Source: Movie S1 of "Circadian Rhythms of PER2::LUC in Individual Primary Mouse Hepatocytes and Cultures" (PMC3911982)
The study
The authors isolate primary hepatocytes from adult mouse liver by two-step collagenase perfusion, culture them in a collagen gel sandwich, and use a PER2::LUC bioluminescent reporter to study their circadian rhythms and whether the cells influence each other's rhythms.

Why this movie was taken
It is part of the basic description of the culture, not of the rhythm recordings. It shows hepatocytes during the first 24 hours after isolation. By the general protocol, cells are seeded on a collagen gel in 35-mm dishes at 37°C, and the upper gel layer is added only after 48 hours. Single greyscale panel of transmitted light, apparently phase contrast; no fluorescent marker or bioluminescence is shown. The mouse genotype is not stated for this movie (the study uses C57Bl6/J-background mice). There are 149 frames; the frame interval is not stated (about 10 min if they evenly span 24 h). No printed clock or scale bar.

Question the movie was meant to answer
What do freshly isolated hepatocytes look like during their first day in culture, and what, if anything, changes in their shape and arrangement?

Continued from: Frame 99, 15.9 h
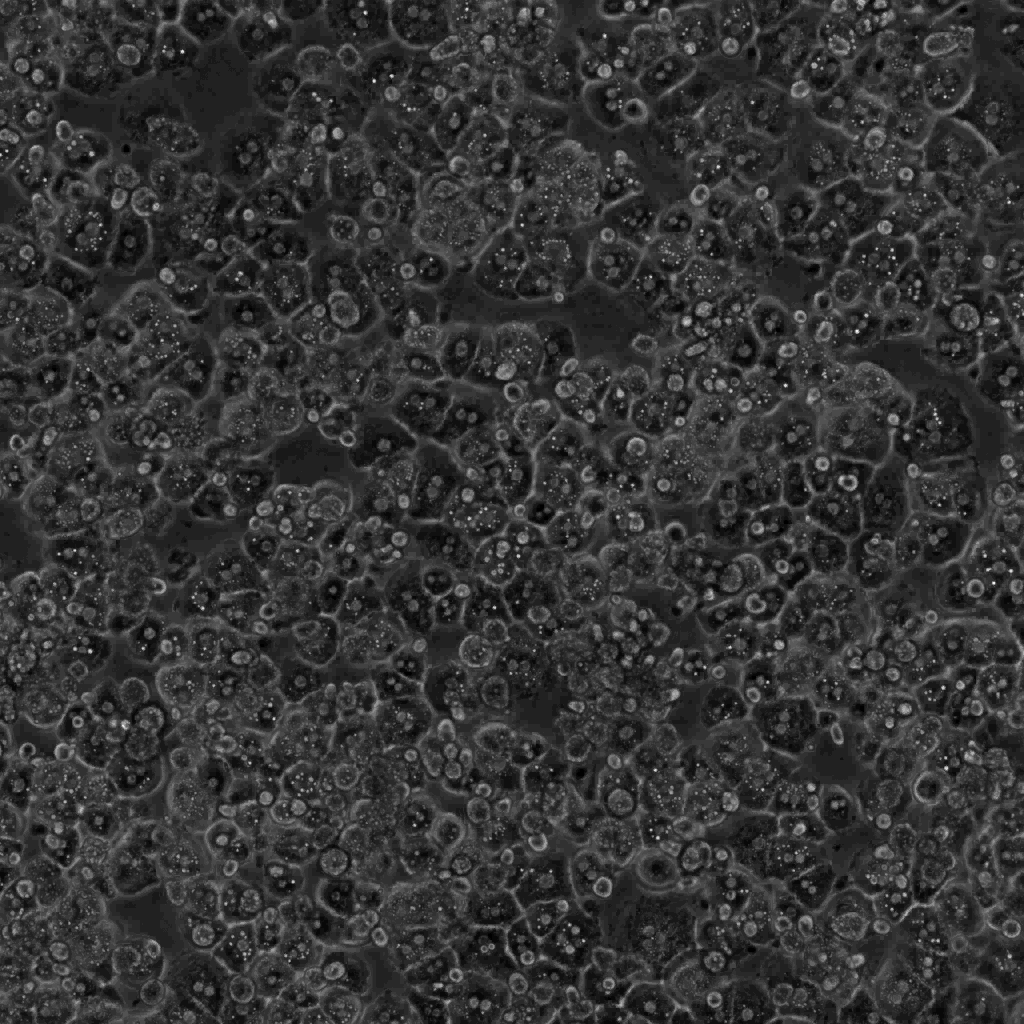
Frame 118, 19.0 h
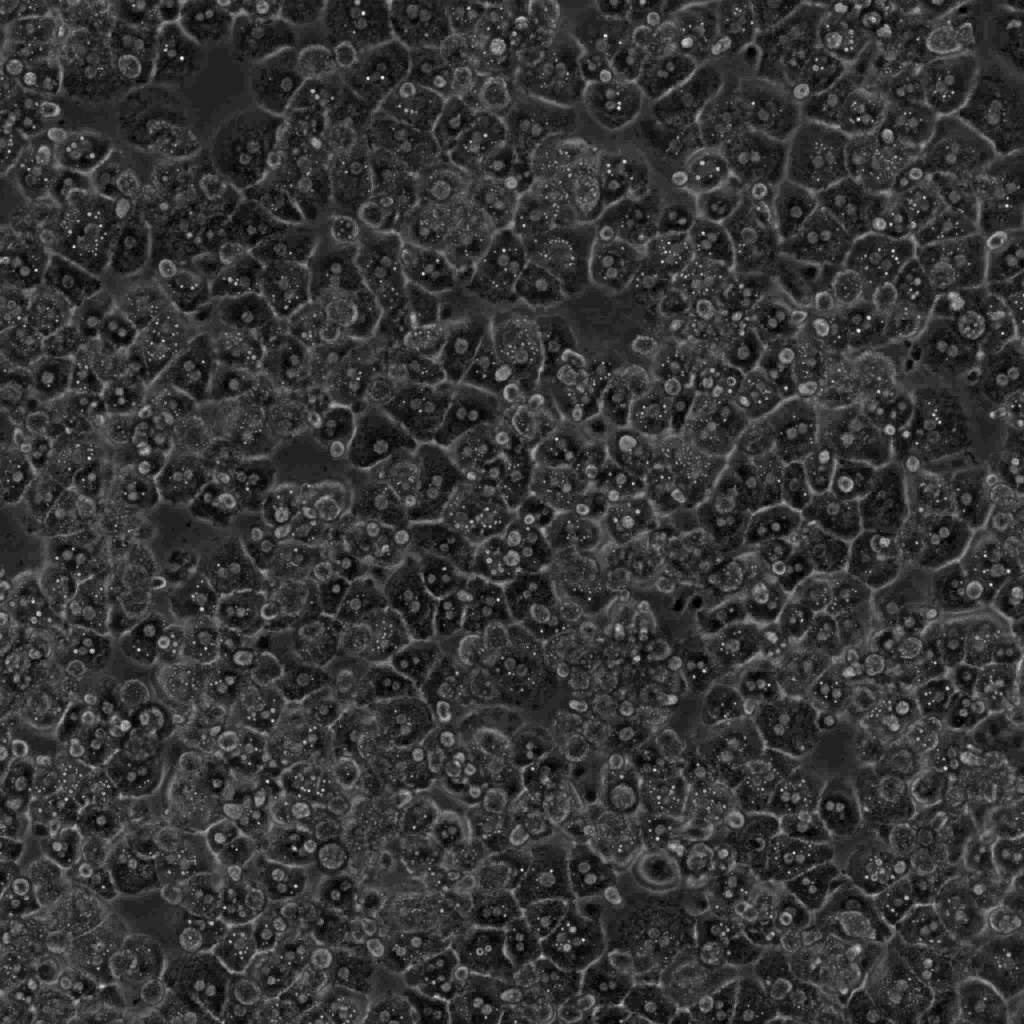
The hepatocytes are consolidating their islands into a more continuous sheet and closing the gaps between them faster than before, so that bare gel falls by a third to a half. The passage above the large spread cell narrows progressively as neighbours' thin margins extend into it, and the long left arm of the upper-central gap shrinks to a smaller opening. Adhesion-anchored protrusion, helped by tension across the sheet, could do this. Cells still barely change position, so spreading rather than migration remains the likelier cause.

Along the cluster beside the large spread cell, broken, curved borders sharpen after about 16.4 h into a long seam spanning several cells that lasts to 19 h. Such continuity suggests mechanically linked junctions, perhaps with canaliculi developing along them, but neither actin nor a lumen is resolved.

Some rounded cells above the upper-central gap flatten and blend into their surroundings, and paired nucleus-like discs become easier to see. The central heap stays lumpy, and small bodies still shift on top, so integration remains incomplete.

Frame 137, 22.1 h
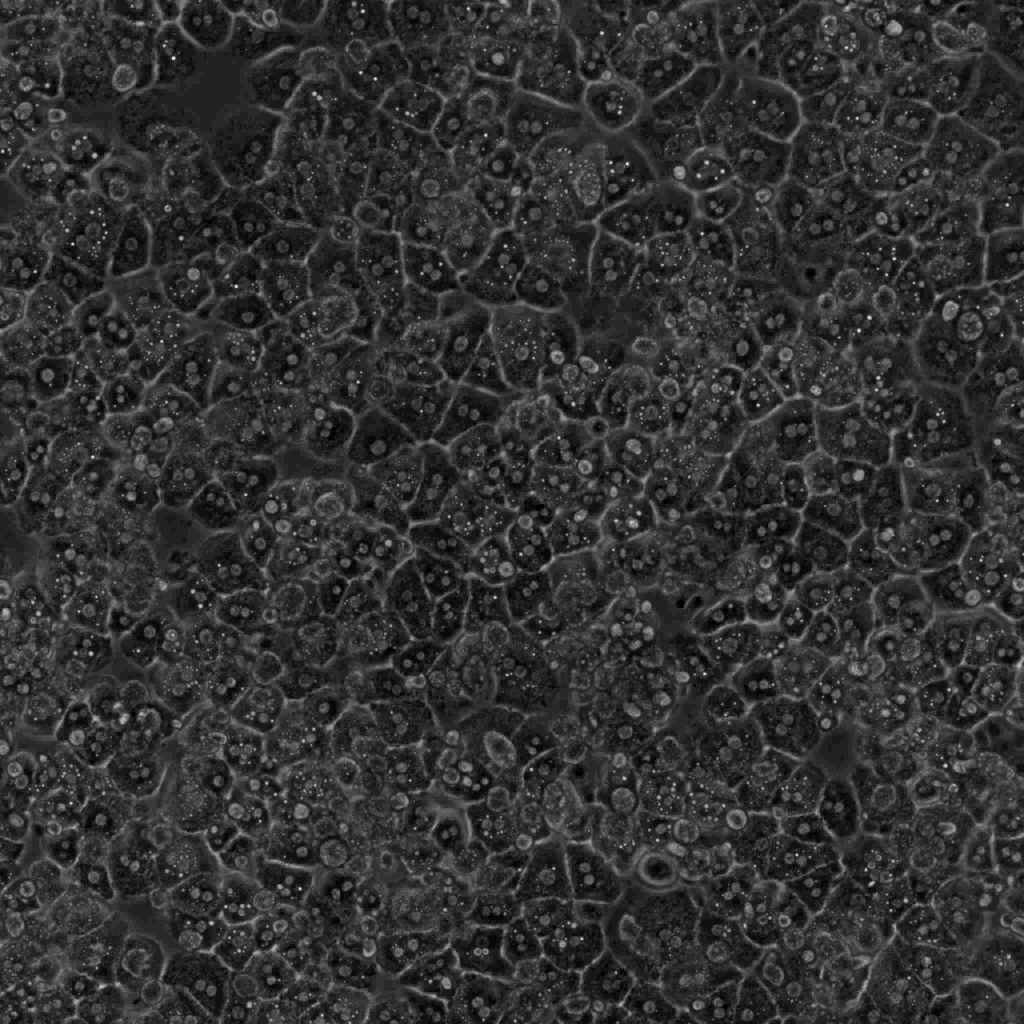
The hepatocytes are now mainly sealing their sheet: margins advance over the last gel between islands while the established borders hold, and the remaining bare gel falls by about half. The upper-central gap, still smooth and open at 19 h, gradually fills with thin, granular cell edges, and the left-central gap narrows to a slit. The cell above the large spread one extends toward it until a narrow seam replaces most of the passage between them. Nuclei barely shift, which favours spreading over migration, though the upper-left and lower-right gaps stay open.

One small object behaves differently. A thin, dark patch emerges from under the upper edge of the upper-central gap at about 19.3 h, advances over the gel, rounds into a bright-rimmed body by 20.4 h, reaches the hepatocytes on the other side and spreads thin again by 21.4 h. Crossing about two cell widths in two hours suggests a motile non-parenchymal cell, but it is unlabelled.

Inside the adjacent cluster, a narrow, U-shaped cell becomes paler and granular and by about 21 h is a polygon with straight sides, probably as junctional tension rebalances. Some short seams stay bright here; canaliculi remain possible but unproven.

Fewer small refractile bodies seem to remain on the cells, and the central heap looks less lumpy. Its upper cells may be integrating while blebs or dead cells burst or detach, but loss and flattening cannot be fully separated here.

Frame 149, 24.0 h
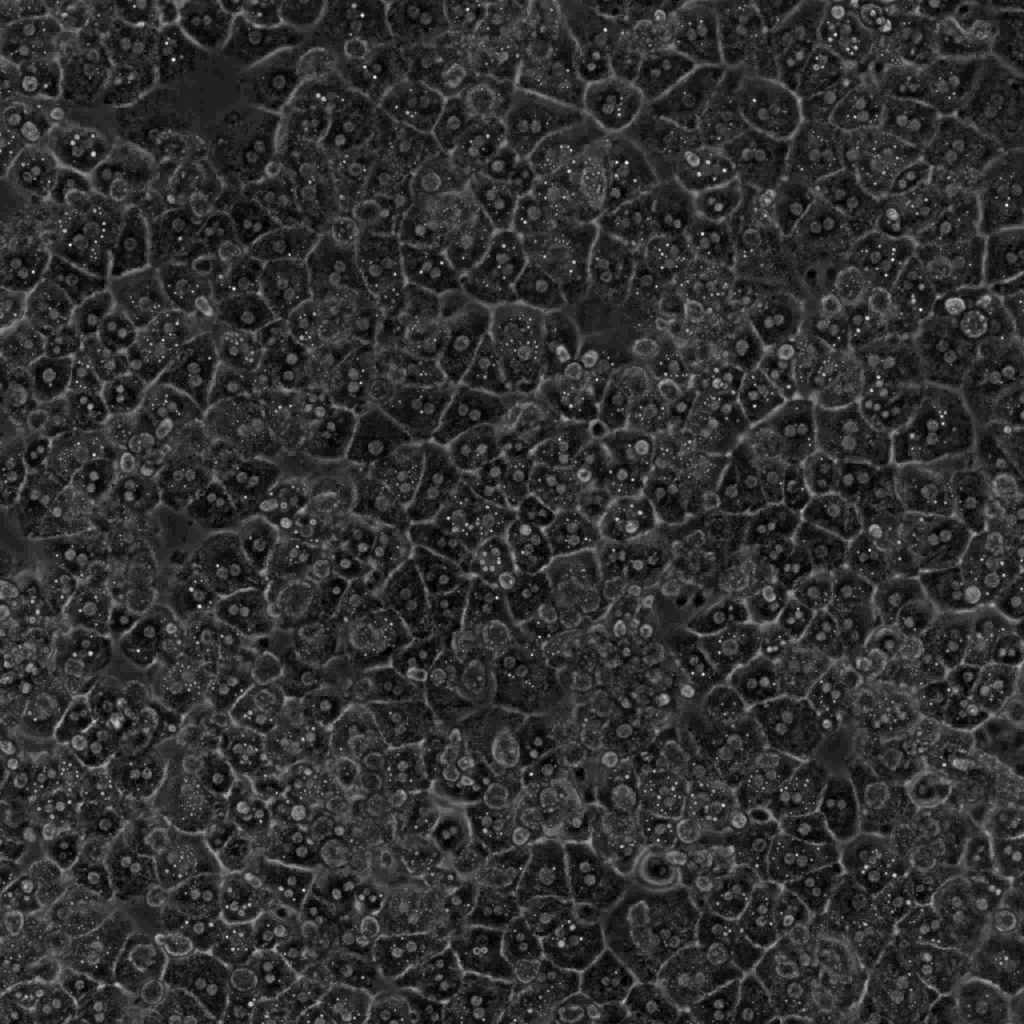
The hepatocytes have largely reached a mechanical steady state: the sheet holds its shape while only its edges and loose surface bodies keep changing. In the right-central island, the same polygons, three-way corners and nuclei persist through nearly two hours, with only slight border adjustments, and across the field the cells typically shift by less than a tenth of their starting diameter. That stability suggests contractile tension is balanced across adhesive contacts, probably cadherin-based, and by integrin grip on collagen. Many cells show two nucleus-like discs; most polyploid rodent hepatocytes are binucleate (PMC8534039). I see no clear division.

Remaining gaps close slowly. The upper-left gap is still the largest and loses only about a tenth of its area as flat, granular margins creep in from its sides; the lower-right gap narrows to a small pocket but is not sealed. Small refractile bodies still relocate over stationary cells, so they remain weakly held.

Over the first day, then, isolated spheres attached, flattened and rebuilt a nearly continuous epithelium mainly by spreading in place. Close contact could permit later signalling between neighbours, but this movie shows neither functional gap junctions, canaliculi nor clock coupling.

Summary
Freshly isolated hepatocytes rebuild an epithelium by balancing cortical tension against two kinds of adhesion: to collagen, probably through integrins, and to neighbours, probably through cadherins. At 0 h, tension dominates and nearly all cells are refractile spheres, alone, in chains or in heaps. By 1.6 h their outlines are typically about 12% wider and the first contacts broaden. By 3.7 h cells beside open gel are about a quarter wider, while crowded ones that could be followed have hardly widened; by 6.8 h some have clearly spread, while clusters compact. From about 9 to 13 h, clusters flatten into islands whose cells meet along straight borders. By 16–19 h the islands join, and three-way corners and nucleus-like discs, often paired, are common. Bare gel shrinks from the first hours onward, to under a tenth of its starting area by 24 h, while cells barely change position, so the sheet grows mainly by spreading in place. At 24 h it is nearly continuous, with a few gaps and some incompletely flattened heaps. Times assume evenly spaced frames over 24 h.

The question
The movie answers the question clearly for shape and arrangement. Freshly isolated hepatocytes are round, refractile and varied in size, scattered or clumped (0 h). They begin widening by 1.6 h and flattening and compacting by 3.7 h, form low islands by 9.9 h, and make a cobblestone-like sheet with distinct borders and visible nuclei by 19 h. At 24 h, that arrangement is nearly continuous and largely stable. Most cells stay near where they settled, and I saw no clear division.

It answers only partly why this happens, because adhesion molecules, actin and viability are unlabelled. It shows neither functional junctions nor clock coupling, and one field cannot show how typical this pace is.

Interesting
Hepatocytes with free gel around them spread hours before many clustered ones (1.6–9.9 h). Cell-cell tension may delay spreading, or clustered cells may have less access to gel. I am fairly sure of the order in the cells followed, but not of the cause. Seeding at several densities, with E-cadherin blocked or myosin inhibited, would test this.

Small refractile bodies shift over the sheet throughout, and two larger, hepatocyte-sized bodies swell into pale rings and burst, leaving ghosts (about 7.3–11.7 h). The bursting ones are probably dying hepatocytes; the small ones could be blebs, dying cells or blood cells. At 19–21 h a small dark body crosses a gap, perhaps a motile non-parenchymal cell. Propidium iodide, annexin V and markers for blood and non-parenchymal cells would distinguish them.

Some borders between hepatocytes brighten into persistent seams after about 16 h. These could be early bile canaliculi, signalling returning polarity, or simply phase halos at thick contacts. My confidence in canaliculi is low. Staining for ZO-1 and BSEP, or testing whether cells secrete a fluorescent bile-acid analogue into the seams, would decide.

